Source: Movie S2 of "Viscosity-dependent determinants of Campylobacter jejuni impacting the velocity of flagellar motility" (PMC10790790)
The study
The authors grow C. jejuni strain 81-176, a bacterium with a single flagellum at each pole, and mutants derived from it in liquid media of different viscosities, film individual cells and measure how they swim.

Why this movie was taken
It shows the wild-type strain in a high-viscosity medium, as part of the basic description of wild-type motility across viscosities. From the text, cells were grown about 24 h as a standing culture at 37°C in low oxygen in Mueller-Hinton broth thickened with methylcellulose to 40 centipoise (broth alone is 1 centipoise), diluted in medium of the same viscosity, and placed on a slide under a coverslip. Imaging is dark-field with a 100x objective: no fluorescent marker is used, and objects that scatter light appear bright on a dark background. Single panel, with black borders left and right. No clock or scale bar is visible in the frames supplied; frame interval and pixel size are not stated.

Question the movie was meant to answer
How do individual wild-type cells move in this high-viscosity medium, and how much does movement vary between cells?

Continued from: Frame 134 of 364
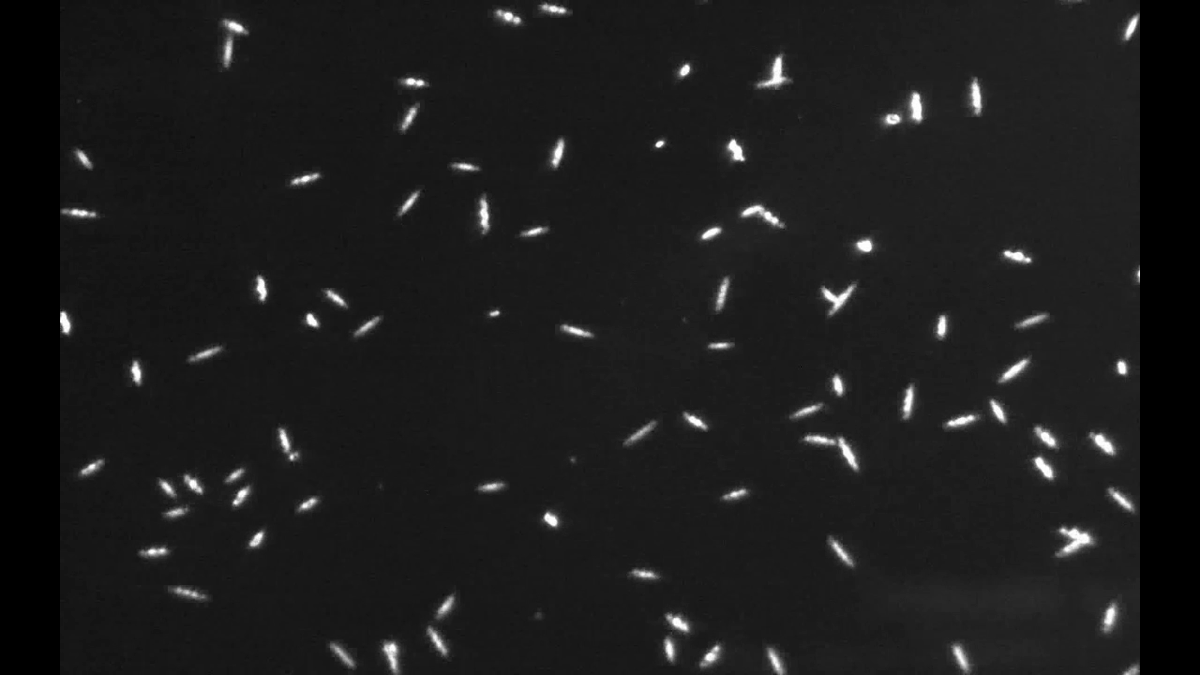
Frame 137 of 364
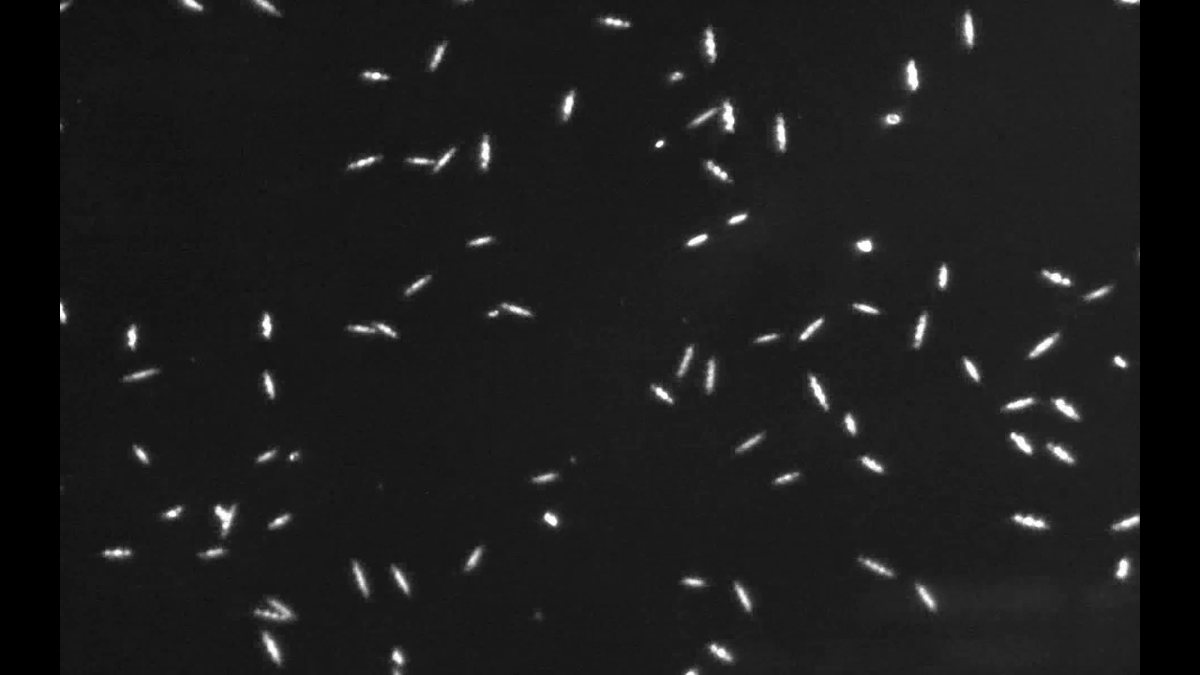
The swimmers keep thrust and heading, and none clearly reverses. Differences in progress persist: the two cells past the ring-like cell again cover about one and two body lengths, so their mismatch lasts and favours a cell-specific difference in thrust or in height above the glass over a momentary slowdown.

Just left of the bright compact cell, two short cells creep about half a length in the same direction. One was touching a beaded swimmer that leaves at an angle and covers over two lengths, so contact and shared medium do not explain the slowness. Weak flagellar thrust or drag near the glass remain possible.

The rod that turned compact at the left now swims away elongated, about one and a half lengths, which supports tilting rather than motor failure. The lower-right overlap has opened, its members leaving in opposite directions. Another swimmer reaches the small compact cell left of centre without displacing it, again favouring attachment.

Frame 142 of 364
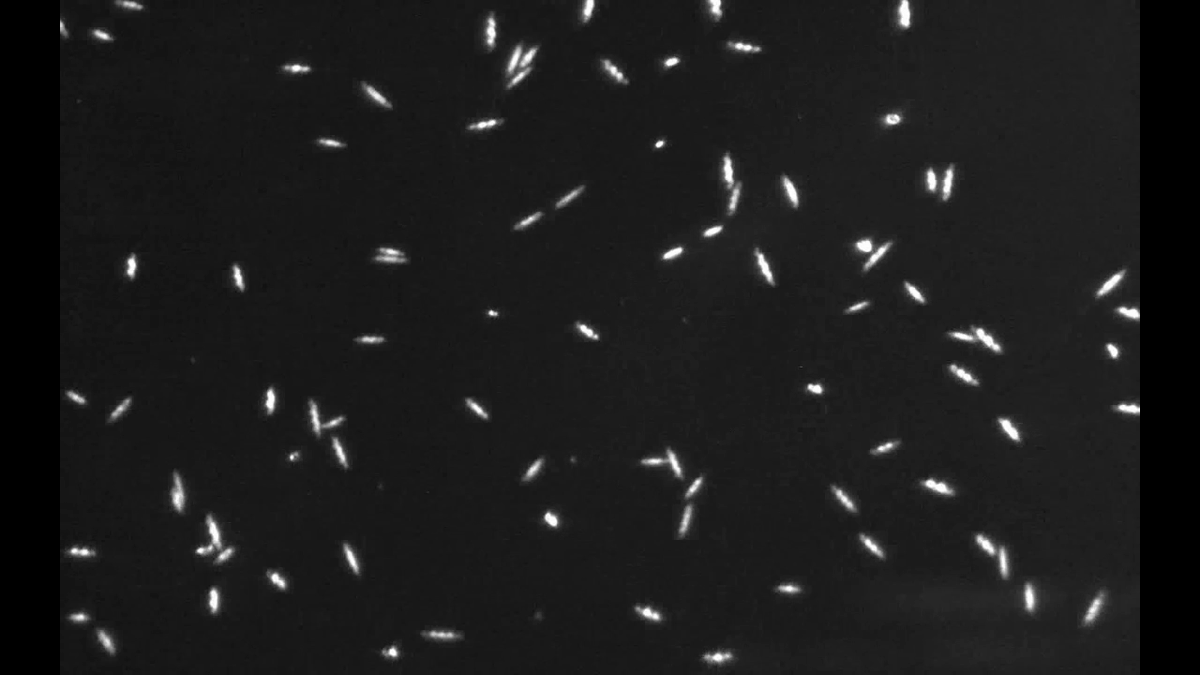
Wild-type swimmers hold steady runs at cell-specific speeds, and one pair shows this directly. Right of the bright compact cell, two cells head the same way, and the trailing one covers more than four of its lengths and draws level with the leader, travelling about 1.5 times as far through the same medium. The two short cells left of that compact cell advance only just over one length, keeping their heading and spacing. Slowness that lasts this long points to lower net thrust or drag near the glass. They might be young cells whose newer pole lacks a full-length flagellum, but that is a guess, and other short cells swim faster.

Opposed swimmers cross and keep going, and I see no clear reversal. One beaded cell below them travels about two lengths while swinging round and becoming compact, so it is probably tilting out of focus while still propelled. A swimmer passes alongside the bright compact cell without moving it.

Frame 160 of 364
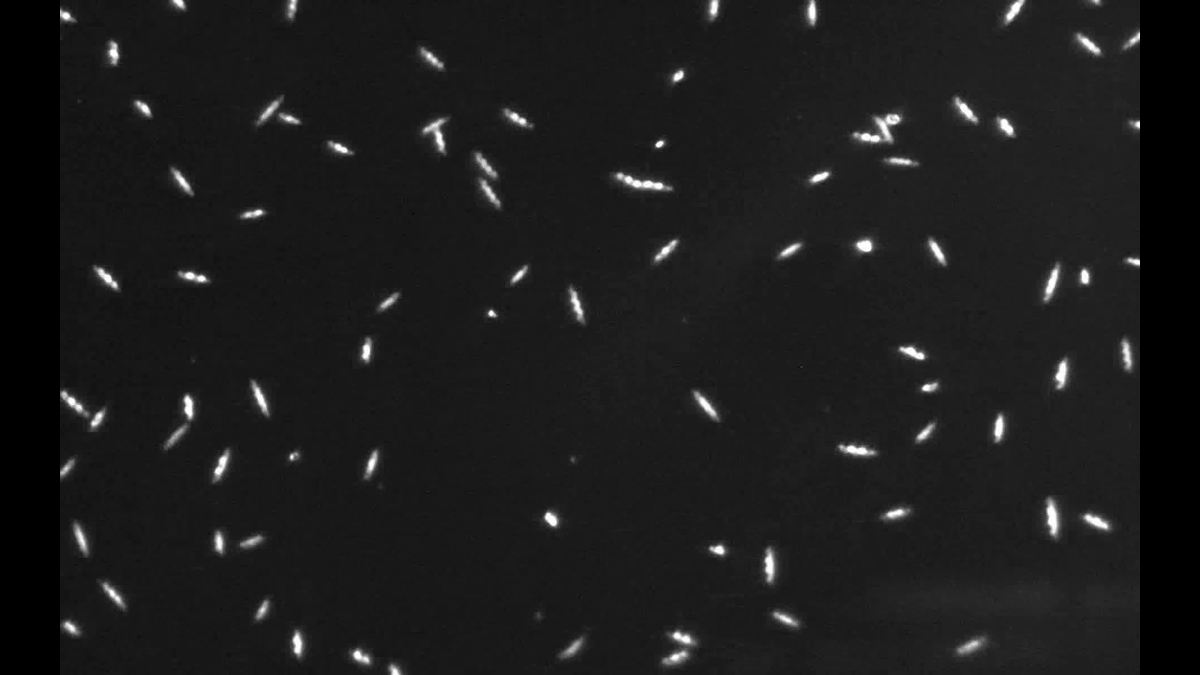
Wild-type swimmers differ about threefold in net progress, and switching direction is one source of the difference. Two beaded cells travel side by side past the bright compact cell for roughly ten body lengths. Below and right of it, a bean-shaped cell covers less than four, slowing steadily until it barely moves. Their shared medium again points to thrust or drag near the glass.

One of the two slow short cells left of the compact cell stands still for a few frames, then backs up along the same axis for about five of its own lengths. The halt followed by backing is what a motor switch should produce; in other work *C. jejuni* cells stop travelling while the wrapped filament unwinds and the other one wraps (PMC7332011). Its partner also pauses, but then resumes its old direction, so proximity did not impose one response. At far left an isolated rod also advances, and by the end has come to a turning point.

The fast pair converges into a chain about twice a normal cell's length, so this is probably two touching cells rather than a filament. A previously compact cell lower down elongates, travels, and finally steps back with no neighbour on it, probably another reversal. The ring-like and bright compact cells stay fixed.

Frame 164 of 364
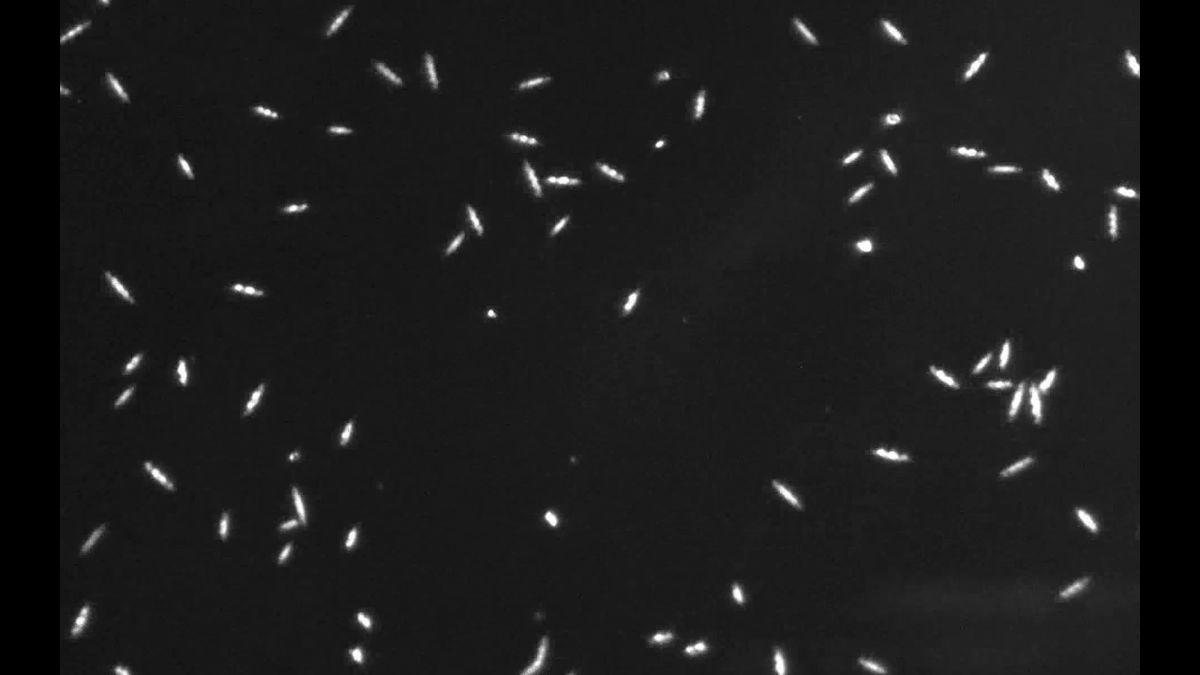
Wild-type swimmers keep up steady thrust, but several cells in the lower right switch direction. The bean-shaped cell, which had slowed almost to a stop while heading up and left, now backs down the same axis by more than one body length. Its slow-down and halt were therefore probably the approach to a motor switch rather than permanently weak motors. Below and left of it, a long beaded rod runs in about one length, looks shorter at its furthest point, and takes its first step back with no neighbour touching it.

To the right, another beaded rod first moves toward one pole, then backs up while its axis swings. This is probably a reversal too, with the flagella exchanging lead and trailing roles, though they remain unseen. At far left an isolated rod turns back in the same way.

Seven cells now crowd together in the lower right, but they arrive from several directions, so this is probably crossing paths again. The double-length chain separates into two cells, which continue about three lengths as an opposed swimmer passes between them, confirming that they were not one filament. Swimmers leave the ring-like cell without moving it.

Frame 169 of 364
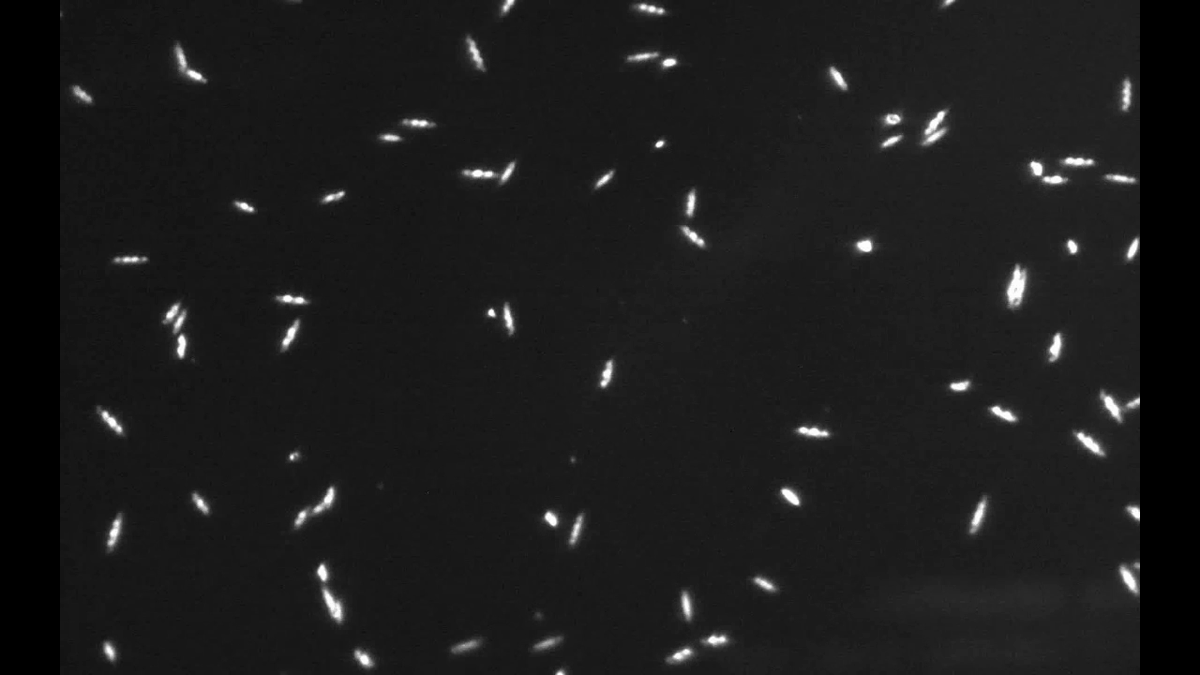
The swimmers keep running at cell-specific speeds, and one crowd member gives a fairly clear view of a reversal. The rightmost rod in the crowd of seven first moves down about half a body length, then backs up along roughly the same axis for more than one length, becoming more upright as it goes. Backing up without a U-turn fits a motor switch that swaps lead and trailing flagella, although contact could contribute and the filaments stay unseen. Two rods that lay beside it run steadily in opposite directions, so the switch is individual rather than a shared response to crowding.

Well below the bright compact cell, a rod that has been swimming steadily from the left ends its run. It backs up by less than one length, shortens into an ovoid and has almost stopped, with no neighbour on it. It is probably catching on the glass or tipping end-on. A swimmer can thus join the non-travelling minority.

The crowd disperses, confirming crossing paths. The upward runner catches a slower overlapping group and merges with it, probably a temporary overlap. Swimmers arrive beside two compact cells to the left without moving either, again favouring attachment, whereas one at upper right creeps less than a body length. The ring-like and bright compact cells stay fixed.

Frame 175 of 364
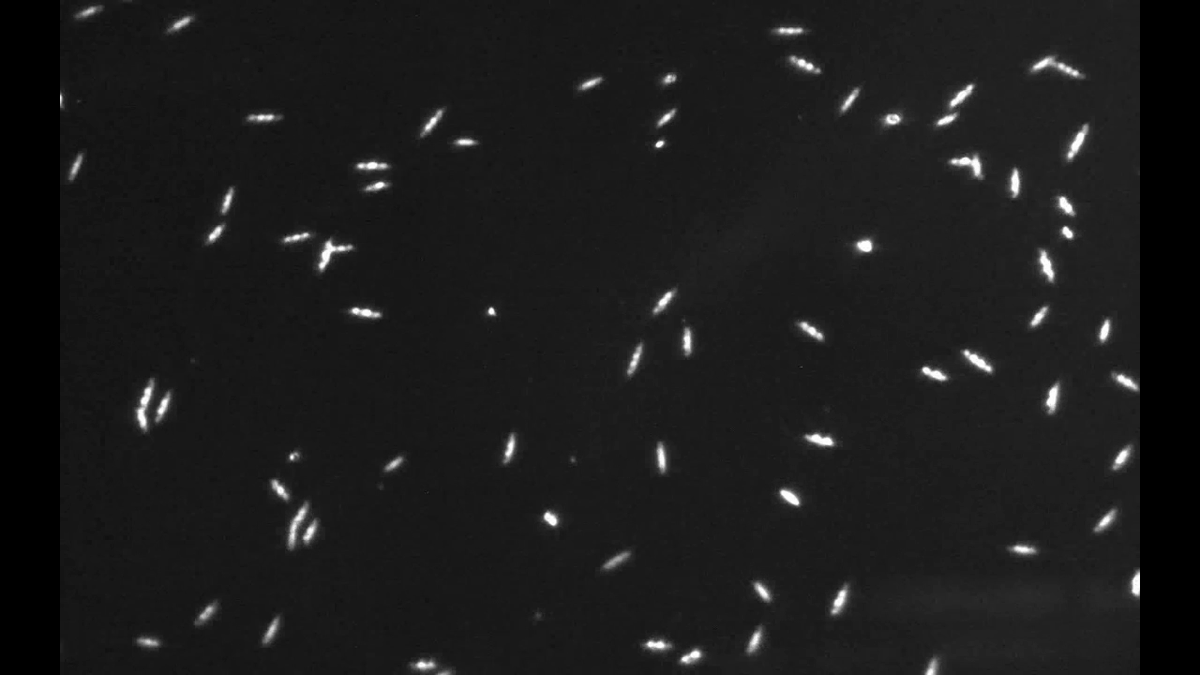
One wild-type cell now gives a very clean reversal, its second in quick succession. The long beaded rod well below the bright compact cell, which had turned back a few frames earlier, travels about one body length more and then returns slightly past its starting point in nearly the same orientation. No neighbour touches it, so contact is unnecessary; a motor switch exchanging the roles of lead and trailing flagella is the likely cause, though the filaments stay unseen. Repeated switching in one cell shows that both poles can lead within a short time. The bean-shaped cell to its right, probably the one that turned earlier, also turns back again and runs up its axis. Another rod beside the ring-like cell probably backs up too, but overlap obscures it.

Just below the beaded rod, the swimmer that had shortened to an ovoid stays exactly in place, so it is now held or has stopped producing thrust.

The merged group at right opens into three swimmers that fan out for about three to four lengths each, again showing crossing paths. A compact cell above elongates, crosses an opposed swimmer and continues, so some compact profiles are tilted, motile rods. A smaller compact cell nearby only creeps about half a length. The ring-like and bright compact cells remain fixed.

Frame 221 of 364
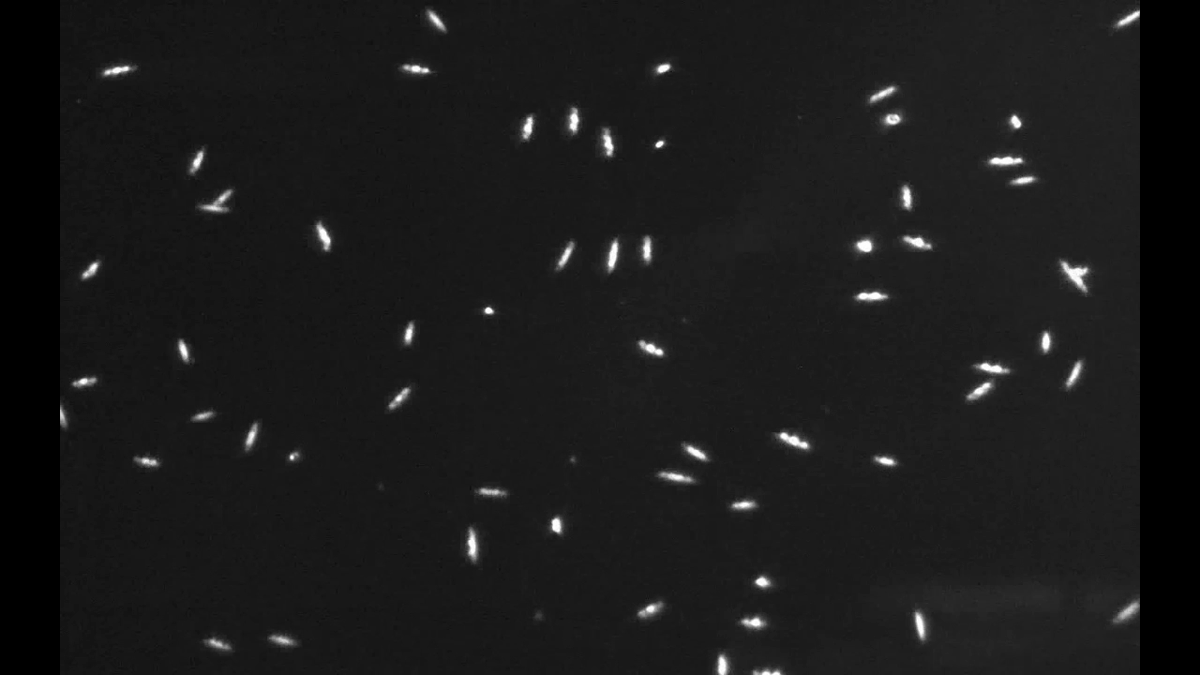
Wild-type motility persists, and reversals are now common. At least six isolated rods in different parts of the field run in, often shorten briefly, and back out along nearly the same axis, including one in mid-field (frame 176), one just below the stationary ovoid cell (184), one near the left edge (187) and one near the right edge (206). Each turns while its neighbours hold course, so these are individual motor switches rather than a response to contact or flow.

The ovoid cell well below the bright compact cell holds still for most of the interval, even as a swimmer overlaps it. At about frame 215 it elongates into a beaded rod and swims off for about three lengths, heading back roughly the way it came. Having arrived as a swimmer, it shows that arrest is reversible. One pole probably stuck to the glass, and thrust from the other end may have pulled it free.

One small compact cell at upper right proves to be a slow swimmer rather than a stuck one. It creeps steadily the same way for nearly four normal body lengths, too directed for free diffusion or wobbling on a tether. Weak thrust, a short body or a steep tilt hiding some of its travel could explain this.

The ring-like and bright compact cells stay fixed despite contacts. Fewer swimmers are in view, probably through movement out of the field or focal plane.

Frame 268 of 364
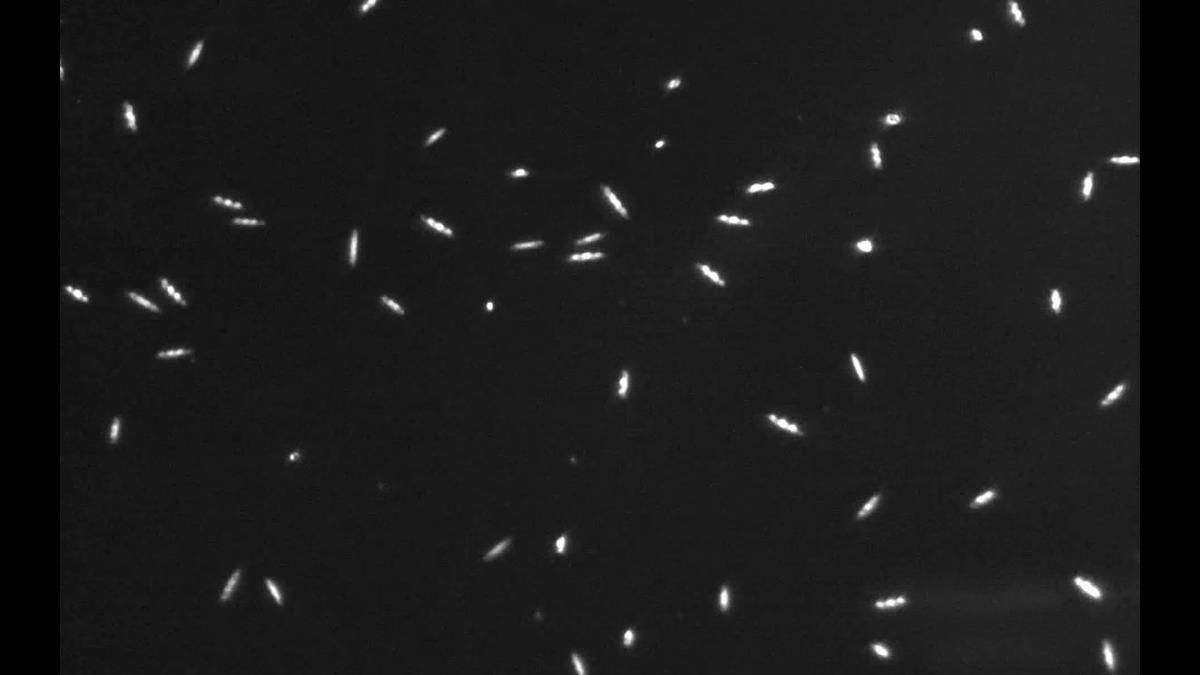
Wild-type cells keep swimming but go on reversing often. At least seven isolated rods, most of them in the left half and mid-field, run in, turn and back out along nearly the same axis (frames 223 to 256). Their neighbours do not turn with them, so each cell switches on its own. Swimmers also travel more slowly than at the start, by about a quarter in the typical cell.

The compact slow swimmer at upper right creeps nearly three more normal body lengths in the same general direction, so its weak but sustained propulsion has lasted two intervals. During the first half, a short rod on the right, probably one cell throughout, runs about seven lengths along its axis, roughly four times as far. Being short therefore does not make a cell slow; low motor torque, poor pairing of the two flagella or a steep tilt could.

The compact cell at the top centre shows the opposite combination, rotation without travel. It still circles about half a length wide, always the same way, for three to four turns, as expected of a tethered cell spun by its motor. A tangle of swimmers forms over the tiny fixed spot below it and disperses without dislodging it. The ring-like and bright compact cells also stay fixed.

Lower right, a beaded rod, if matched correctly, barely moves at first and then creeps about one length, suggesting variable thrust or drag near the glass.

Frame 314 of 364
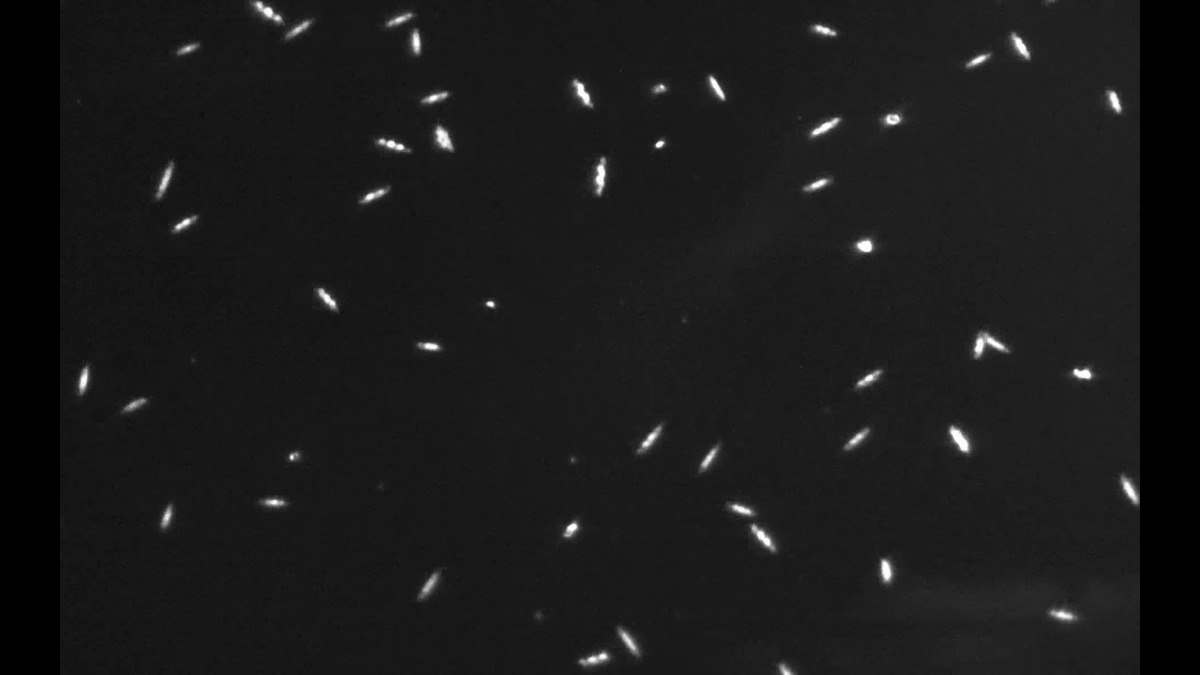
Reversals continue to add to the variation, because many wild-type cells switch lead and trailing flagella during otherwise steady swimming. Left of the tiny fixed spot at the top centre, a beaded rod advances, turns at about frame 301 and backs out about two lengths, keeping its tilt and touching no neighbour. Rods in mid-field and at right do the same around frames 269, 280, 283, 293, 305 and 307. In the lower right, a thick, bright rod, if matched correctly, slows while moving downward, then backs up and runs five to six body lengths up along its axis. A motor switch fits these better than U-turns, though the filaments stay unseen.

The compact slow swimmer at upper right stalls, then moves toward the edge and is probably lost from view, so its weak propulsion is less steady than I described. The compact cell at top centre circles about three more times in its usual direction without progress, consistent with a motor turning against a tether.

Swimmers bunch in mid-field, then around the bright compact and ring-like cells, and disperse, leaving both in place. These again look like crossing paths, with attachment holding the two fixed cells.

